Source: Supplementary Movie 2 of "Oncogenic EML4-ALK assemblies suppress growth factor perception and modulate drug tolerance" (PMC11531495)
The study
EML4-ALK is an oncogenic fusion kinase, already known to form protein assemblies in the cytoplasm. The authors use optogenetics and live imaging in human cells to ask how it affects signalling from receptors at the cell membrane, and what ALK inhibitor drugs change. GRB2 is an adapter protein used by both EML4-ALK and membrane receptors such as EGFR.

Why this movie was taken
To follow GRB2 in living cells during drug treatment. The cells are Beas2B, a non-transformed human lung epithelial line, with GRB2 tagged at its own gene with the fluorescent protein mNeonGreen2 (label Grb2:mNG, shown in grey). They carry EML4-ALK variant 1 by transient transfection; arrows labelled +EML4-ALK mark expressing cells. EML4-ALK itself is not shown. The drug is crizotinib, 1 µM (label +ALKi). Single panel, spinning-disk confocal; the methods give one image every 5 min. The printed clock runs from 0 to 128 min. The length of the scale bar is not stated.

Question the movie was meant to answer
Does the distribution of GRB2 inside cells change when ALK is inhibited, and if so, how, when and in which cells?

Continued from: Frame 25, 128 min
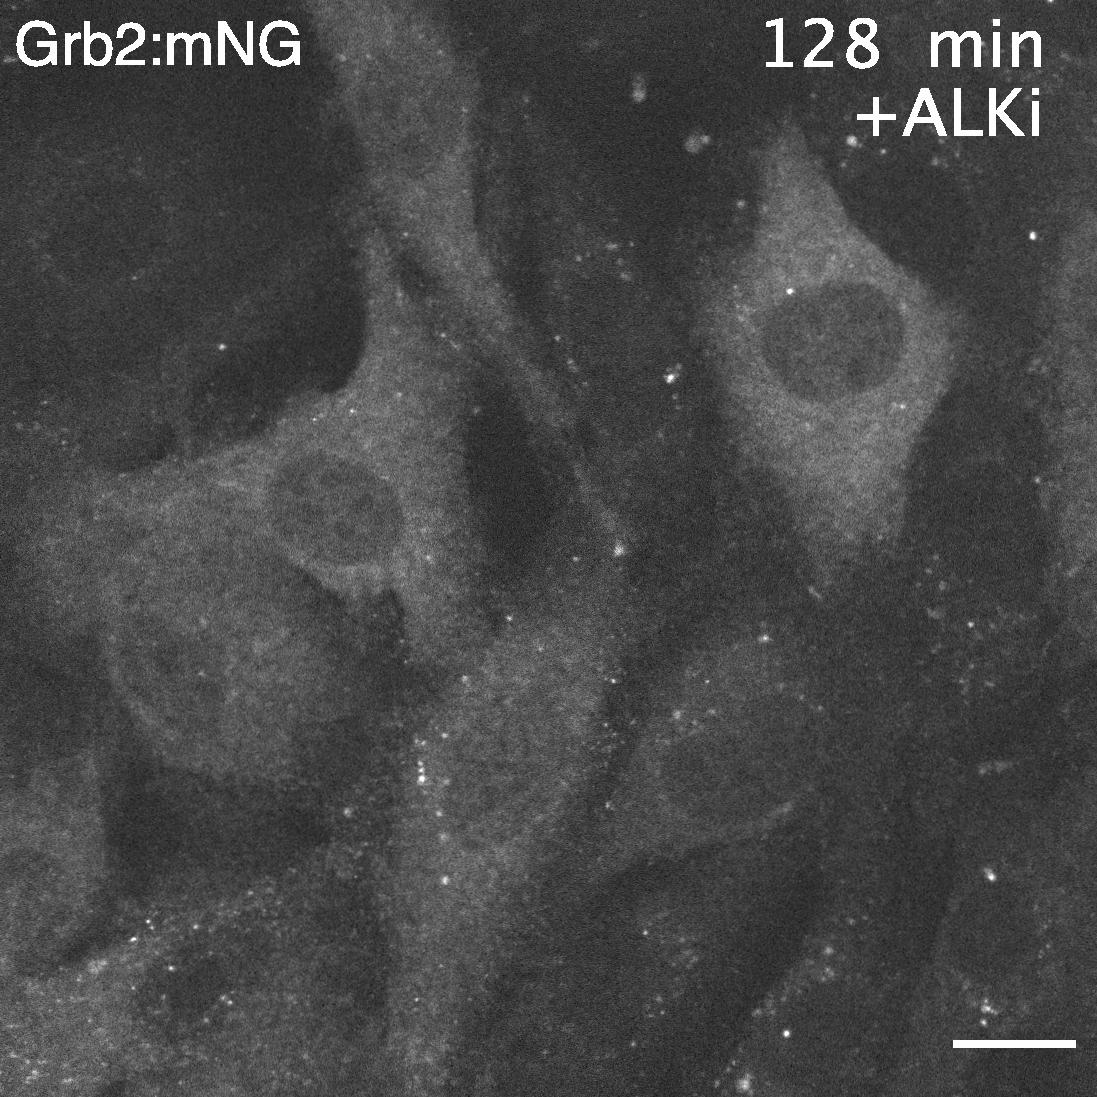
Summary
EML4-ALK self-associates, and its clustered kinases phosphorylate one another. GRB2 docks on these phosphotyrosines and is held away from the cytosol. At 0 min both marked cells concentrate GRB2 in dozens of puncta, while several unmarked neighbours keep it diffuse. At 5 min, the first frame labelled with crizotinib, little has changed. Both marked cells then release GRB2 almost together: punctate signal halves at about 13 to 16 min on the clock in the upper cell and 15 to 19 min in the lower one. The lower cell began with more than twice as much, so its puncta remain visible longer, thinning to about a dozen by 38 min. Cytosolic GRB2 rises as puncta fade. Phosphatases probably remove the docking sites once ALK is blocked. GRB2 then stays mostly dispersed to 128 min, with about a dozen puncta along one side of the lower cell. One body at the tip of the upper cell's process becomes brighter by 68 min and persists.

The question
Yes: when ALK is inhibited, GRB2 moves from puncta to a mostly diffuse cytoplasmic distribution. Both marked cells show this, as do two punctate, probably transfected cells: the elongated one beside the lower marked cell and one at the left edge. Cells with diffuse GRB2 stay diffuse. The key frames are 5, 13, 18, 23 and 38 min, and 68 to 128 min show that the change lasts.

The movie answers the distribution question clearly for these few cells, but the mechanism only partly. Bleaching or focus alone is unlikely, because diffuse neighbours keep nearly the same brightness during the release. There is one frame before the drug label, no vehicle control and no view of EML4-ALK, phosphotyrosine or receptors. Crizotinib also inhibits MET. In other work with fixed cells, 24 h of crizotinib reduced GRB2 on EML4-ALK granules (PMC8127962), and two other ALK inhibitors dissolved variant 1 foci themselves (PMC8647013), so the scaffold may disperse here as well.

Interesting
1. The two marked cells differ more than twofold in punctate GRB2, yet their release times differ by only about 2 to 3 min, less than the time between images. This suggests that release depends on steps common to every assembly, such as drug entry, dephosphorylation or GRB2 escape, rather than mainly on load. Two cells cannot establish this. Faster imaging of tagged EML4-ALK with GRB2 in many cells would test it.

2. Some puncta persist in the lower marked cell to 128 min, and a diffuse unmarked cell has spots at its nuclear edge both before the drug label and late in treatment. Some may be endosomes carrying active receptors, or autofluorescent lysosomes. I am fairly sure some spots do not need EML4-ALK, but not what they are. Endosome and lysosome markers, untagged cells and an EGFR inhibitor would separate these options.

3. The lower marked cell's irregular GRB2 patches beside the nucleus fade by 38 min along with its puncta. They could be merged assemblies or GRB2-rich membranes. The fading is clear, although focus could contribute. Z-stacks with EML4-ALK and membrane markers, plus drug washout, would test their identity and ALK dependence.

